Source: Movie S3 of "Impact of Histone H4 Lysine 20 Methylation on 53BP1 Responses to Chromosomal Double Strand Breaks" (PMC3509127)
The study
The authors use a focused multi-photon laser to make DNA double-strand breaks in a tiny volume of the nucleus of living mouse embryonic fibroblasts (MEFs), and film how DNA damage response proteins behave there in cells with different repair or histone-methylation factors altered.

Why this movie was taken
It shows a wild type MEF treated with siRNA against RNF8, an E3 ubiquitin ligase of the damage response; a separate movie shows the control (luciferase siRNA). Cells were imaged 48 h after transfection. The single grey channel is mCherry-F53BP1, a fluorescently tagged fragment of 53BP1 containing its chromatin localization domains, seen by epifluorescence. The laser (780 nm, 25 mW average, 5 s) is applied after the pre-damage images. The printed clock runs from -01:00 to 30:00 min:sec, with frames about 30 s apart. Scale bar 10 µm. A drawn square is not explained; it probably marks the targeted or tracked region.

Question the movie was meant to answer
Does the distribution of mCherry-F53BP1 change after laser damage in an RNF8-depleted cell, and if so where, when and how strongly?

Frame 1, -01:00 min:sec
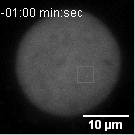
Before damage, this fibroblast nucleus holds mCherry-F53BP1 as a dispersed pool: the signal fills the nucleus almost evenly and is nearly absent from the surrounding cytoplasm, so the fragment is nuclear but not concentrated at any site. Slightly dimmer patches are probably nucleoli or dense chromatin that partly exclude it. No bright focus stands out, including inside the square, so there is no obvious pre-existing accumulation at a break, although small or weak foci could be lost in the epifluorescence blur.

From other work, a double-strand break activates ATM, which phosphorylates H2AX. MDC1 docks there and brings in RNF8, whose ubiquitin signalling recruits RNF168 to ubiquitinate H2A-type histones. 53BP1 reads that ubiquitin through a short recruitment motif while its tandem Tudor domains grip H4K20me2 (PMC7666136), and so gathers on chromatin flanking the break. The methyl mark is already widespread in undamaged chromatin, yet the fragment is diffuse here, which fits the idea that methylation alone does not concentrate it.

The laser will create breaks in a tiny volume, testing whether the fragment can still accumulate when RNF8 is depleted. Failure would point to a need for RNF8; a residual response could mean incomplete knockdown or an RNF8-independent route. The frame itself cannot show how much RNF8 remains.

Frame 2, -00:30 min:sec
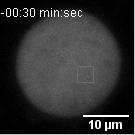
The nucleus has not visibly changed in this half minute before the laser: mCherry-F53BP1 stays spread through the nucleoplasm at about the same level, with no focus forming inside the square or elsewhere. This gives a short, two-image baseline in which imaging itself has not provoked a visible accumulation of the fragment, so a lasting local rise after the laser could be attributed to the damage.

A steady overall pattern does not mean the molecules are still. The fragment is probably diffusing and binding chromatin only briefly, with no site holding enough of it to stand out. The faint dim patches keep largely the same layout in the two images, so they are real nuclear structure, although only a few per cent dimmer than their surroundings. That supports reading them as nucleoli or dense chromatin that partly exclude the fragment. The nuclear outline also holds its shape and position, which will make later local changes easier to judge.

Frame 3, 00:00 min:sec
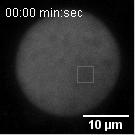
The nucleus has probably just taken the laser hit: mCherry-F53BP1 is now dimmer inside the square and across the side of the nucleus around it, while the opposite side has lost much less. The likeliest cause is photobleaching of mCherry at the laser focus, not loss of the protein or its release from chromatin. The dimming is broad and shallow instead of a sharp hole, which supports the earlier guess that most of the fragment is mobile: during the 5 s exposure, bleached molecules would diffuse out and fresh ones in. The nearby nuclear edge may deepen the dip on that side, because it limits resupply. Out-of-focus light also softens it.

No focus of mCherry-F53BP1 has formed, but this says little about RNF8 yet. In other work, 53BP1 gathers at breaks over minutes, after the upstream phosphorylation and ubiquitin steps. Any later rise in the square must be separated from simple diffusive refilling, which should stop once the nucleus is even again.

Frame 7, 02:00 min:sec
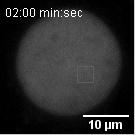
The mobile pool of mCherry-F53BP1 has re-mixed across the nucleus. The target, about 32% dimmer at the hit, refills mostly within the first 30 s, while the opposite side goes on losing signal until, by about 1:30 to 2:00, the whole nucleus sits evenly some 12% below its level before the laser. This supports bleaching followed by exchange: intact molecules diffuse in, bleached ones diffuse out, and the loss is shared by the whole nucleus. Such refilling over several micrometres means most of the fragment is not held tightly on chromatin. The last evening-out across the full width takes one to two minutes, perhaps because brief chromatin contacts slow the fragment.

The refilling stops at the level of the surrounding nucleoplasm, with no focus in the square, so there is no sign yet of added binding at breaks. At 2 min this could reflect missing RNF8 signalling or simply be too early, since the upstream steps take time.

The dim patches seen before the laser are still in the same places.

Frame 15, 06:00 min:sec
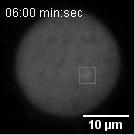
The damaged chromatin has begun to hold mCherry-F53BP1: a faint focus about 2.4 µm wide appears inside the square. A slight excess at the centre of the site is measurable from about 2:30, the focus is suggested by eye near 4:00, and it strengthens to 5:30 and 6:00, when the site averages about 18% above the nucleoplasm around it. Diffusive refilling cannot explain this, because the signal now exceeds the surrounding nucleoplasm; the fragment must be binding there, or staying bound longer. The delay of minutes fits a site made by upstream signalling, probably new ubiquitin marks read together with existing H4K20 methylation.

As soon as the focus is plain, at 5:30 and 6:00, it shows a slightly dimmer centre, too small to interpret firmly.

Most of the fragment remains dispersed, and the rest of the nucleus shows no other new focus, so the response is local and weak so far. RNF8 depletion has therefore not abolished recruitment in this cell. Residual RNF8 after knockdown or an RNF8-independent route could each explain this, and only the control can show whether it is reduced or delayed.

The square has shifted slightly with the focus still inside, suggesting it tracks the damaged site.

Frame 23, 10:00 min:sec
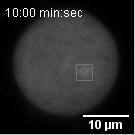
The damaged site keeps holding mCherry-F53BP1 and its pool grows modestly: the site rises from about 18% above the surrounding nucleoplasm at 6:00 to about 20-23% by 9:00 to 10:00, slower growth than in the minutes before. Its width stays near 2.3-2.4 µm, so the fragment is being added within the same patch of chromatin, with no sign that binding marks are spreading outward at this resolution.

The fast exchange seen after the laser suggests the focus is probably a balance of arrival and release, with slightly more binding sites than before. The surrounding nucleoplasm is not visibly drained: the focus accounts for only about 0.6% of the nuclear signal. No other focus appears, which ties the response to the laser damage.

A persistent but faint focus strengthens the case for residual recruitment after RNF8 siRNA. The focus shifts by under 1 µm, partly with the whole nucleus, as expected for chromatin-bound protein.

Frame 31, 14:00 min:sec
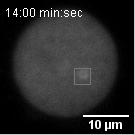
The damaged chromatin is still gaining mCherry-F53BP1: from about 12:00 the focus stands out more steadily, and the site rises from about 20% above the surrounding nucleoplasm at 10:00 to about 27% at 14:00. The gain is slow, with no burst. Because the fragment mixes across the nucleus within about two minutes, delivery should not be limiting; the number of binding sites, or how long each holds the fragment, probably sets the pace. Slow ubiquitin marking by residual RNF8, or by another ligase, would fit.

The focus stays about 2.3 µm wide, so the extra fragment again goes into the same patch and not into newly recruited chromatin at its edges.

Most of the fragment stays dispersed and no second site persists. The focus moves by about 0.6 µm, more than the nuclear outline does, which could be local chromatin motion or slight nuclear rotation.

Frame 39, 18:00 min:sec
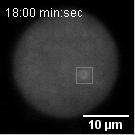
The damaged site goes on gaining mCherry-F53BP1, from about 27% to about 31% above the surrounding nucleoplasm, at a pace similar to or slightly slower than in the previous four minutes. Its width is unchanged at about 2.4 µm.

The fragment often sits around a slightly dimmer centre, well under 1 µm across, clearest at 15:30, 17:30 and 18:00. The same pattern was already present at 5:30 and 7:30, when the focus had only just formed, so it is not a new rearrangement of the site.

A leftover bleached hole is unlikely, because the mobile pool refilled the region before binding became visible. The brighter rim could be flanking chromatin carrying the binding marks, around a centre that the laser disrupted or that other repair proteins occupy. In other work, resection-linked clearing of 53BP1 from the core of foci was seen in G2 cells at 8 h but not at 30 min (PMC3905848), so it is a poor match here. A small focus slightly out of focus can also look like a ring, so the structure remains tentative.

Most of the fragment is still dispersed and no second site persists, so the response remains local and weak.

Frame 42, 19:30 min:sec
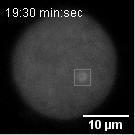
The damaged chromatin gains a little more bound mCherry-F53BP1 over these 90 s: the site goes from about 31% to about 35% above the surrounding nucleoplasm, a change only slightly larger than the frame-to-frame scatter. Its width stays about 2.4 µm, and by now it holds roughly 1% of the nuclear signal. Binding sites, or the time each holds the fragment, were therefore probably still increasing slowly.

The rim around a dimmer centre persists in a flickering form. The site looks patchy, with its strongest signal off-centre, at 19:00, but a dimmer middle is visible again at 19:30. A feature that has come and gone since the focus first formed is more likely the shape of the damaged chromatin, seen near the limit of resolution and noise, than a repair step opening and closing the centre.

The focus moves about 0.5 µm along with the nuclear outline, so the whole nucleus has drifted and the fragment stays tied to the same chromatin.

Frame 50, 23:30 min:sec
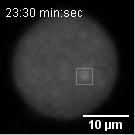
The damaged chromatin still holds its bound mCherry-F53BP1 four minutes later, but the slow rise has stopped: the site stays about 31-35% above the surrounding nucleoplasm throughout, with no lasting gain or loss, and about 2.4 µm wide. Binding has reached a plateau. Because most of the fragment exchanges quickly, a steady focus probably means that the marks it binds are being kept or renewed, not that the same molecules sit there throughout. It also gives no sign that the site is being dismantled, although persistent binding alone cannot show whether the breaks remain open.

The dimmer centre is still seen at 20:00, 20:30 and 21:30, then becomes faint or absent from 22:00. The nuclear edge has been slowly softening, so a small loss of focus could fill in the centre; this need not mean that binding there has changed.

The dispersed pool stays at a similar level and no comparable focus appears elsewhere, so supply is unlikely to limit binding. A shortage of binding sites after RNF8 depletion is a plausible reason for the low ceiling, but that needs the control. The focus has moved about 0.6 µm, partly with the nucleus.

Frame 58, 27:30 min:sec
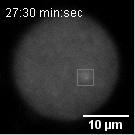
The damaged chromatin still holds its bound mCherry-F53BP1, and the plateau now extends from about 19:30 to at least 27:00. The focus is present throughout these four minutes, about 2.4 µm wide and 30-34% above the surrounding nucleoplasm until 27:00. At 27:30 the excess falls to about 27% and the strongest signal sits off-centre. This one frame does not show that the site is being taken apart: its overall width has not shrunk, and a slight focus change could lower its contrast.

A flat plateau after a slow rise suggests that binding sites are no longer accumulating. Probably mark-writing by residual RNF8, or by another ligase, is now balanced by removal of ubiquitin, or the chromatin that can be marked is used up; the movie cannot separate these.

The dispersed pool stays near its earlier level with no second lasting focus. The focus moves only about 0.3 µm, along with the nucleus, as expected if the fragment stays on the same chromatin.

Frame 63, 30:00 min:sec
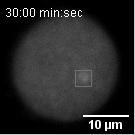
The damaged chromatin still holds its bound mCherry-F53BP1 when the record ends, so neither renewed build-up nor lasting dismantling of the site is seen within 30 min. The dip that began at 27:30 lasts through 28:00 and then reverses: by 29:00 to 30:00 the site is again about 31-34% above the surrounding nucleoplasm, about 2.5 µm wide and more evenly filled. The dip was therefore a passing fluctuation. The focus shifts about 0.5 µm, partly with the nucleus.

In this RNF8-siRNA cell, then, the fragment does redistribute, but only at the damaged site: a first excess at about 2:30 to 4:00, roughly half of the final contrast by 5:30 to 6:00, a slower rise to about 19:30, and a plateau. About 1% of the nuclear signal is captured. In the two luciferase-siRNA control movies, which show a similar laser dip and refilling, the site passes the nucleoplasm by about 1:30 to 2:00 and ends at least four times further above it. Weak and somewhat late binding despite a mobile pool fits a shortage of binding sites, as expected if little ubiquitin marking occurs without RNF8. Residual RNF8 or another route could make the remaining sites. More cells and a measure of knockdown are needed to show how much recruitment depends on RNF8.

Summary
A double-strand break sets off signalling that marks nearby chromatin. In other work, RNF8 starts the ubiquitin marking there, and 53BP1 reads H2A ubiquitin together with widespread H4K20 methylation (PMC7666136). In this RNF8-siRNA fibroblast, mCherry-F53BP1 began as an almost even nuclear pool (-01:00 to -00:30). At 00:00 it was about 32% dimmer at the target, probably from laser bleaching; most of that refilled within 30 s and the nucleus was even by about 2 min, so most of the fragment is mobile. Nothing had gathered by 02:00. A slight local excess began at about 02:30, was suggested by eye near 04:00 and was plain by 05:30. The site stood about 18% above the surrounding nucleoplasm at 06:00, 27% at 14:00 and 35% at 19:30, then held a rough plateau to 30:00 apart from a brief dip at 27:30 to 28:00. The focus stayed about 2.4 µm wide, so binding grew within one patch and did not spread visibly. A dimmer centre recurred from 05:30 to about 21:30 and then faded as the image softened; it appeared too early to be good evidence of resection. Only about 1% of the nuclear signal was captured. A shortage of binding sites, rather than slow delivery, probably limits the response.

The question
Yes, mCherry-F53BP1 redistributes after damage, but weakly and only at the targeted site. The frames at -01:00 and 02:00 show no focus, 06:00 shows a faint one, 14:00 and 19:30 show the rise, and 30:00 shows that it persists. No other lasting focus appears. The movie answers clearly whether and where the fragment accumulates, and gives its strength in this cell; the exact onset lies near the noise. Two luciferase-siRNA control movies show a similar laser dip and refilling, yet their sites exceed the nucleoplasm by about 01:30 to 02:00 and end at 2.5 times its level or more, against about 1.3 times here. Their foci are saturated in the image, so the excess here is at least four times smaller. This supports a need for RNF8, but it compares single cells; more cells and a measure of knockdown are needed. Residual RNF8 could explain the remaining binding, as could an RNF8-independent route. In other work, the H2AX tail can recruit 53BP1 independently of MDC1, RNF8 and RNF168 in some engineered cells (PMC11143218).

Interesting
1. The fragment mixes across the nucleus within about two minutes, yet the focus lasts more than 20 min. The site probably exchanges its molecules while keeping its binding marks. I am fairly sure of the free pool's mobility, but turnover in the focus is a guess. Bleaching the focus alone and following its recovery would test it.

2. No bright chromocentre-like spots appear before damage, although H4K20 trimethylation is a hallmark of pericentric heterochromatin in other work (PMC2701926). The fragment may bind that state poorly or be shut out of compact chromatin. Confidence is moderate to low because of blur. Confocal imaging with a DNA stain, and in cells lacking the trimethyl-writing enzymes, would help.

3. The nucleus is about 22 µm across, clearly larger than the roughly 16 and 18 µm nuclei in the two luciferase control movies. The cell could be polyploid, in G2 or just well spread. In other work, newly replicated chromatin carries diluted H4K20me2 and recruits 53BP1 less well (PMC8046418), so cell-cycle stage might also weaken the focus. This is speculative; imaging with a cell-cycle reporter and measuring DNA content would test it.

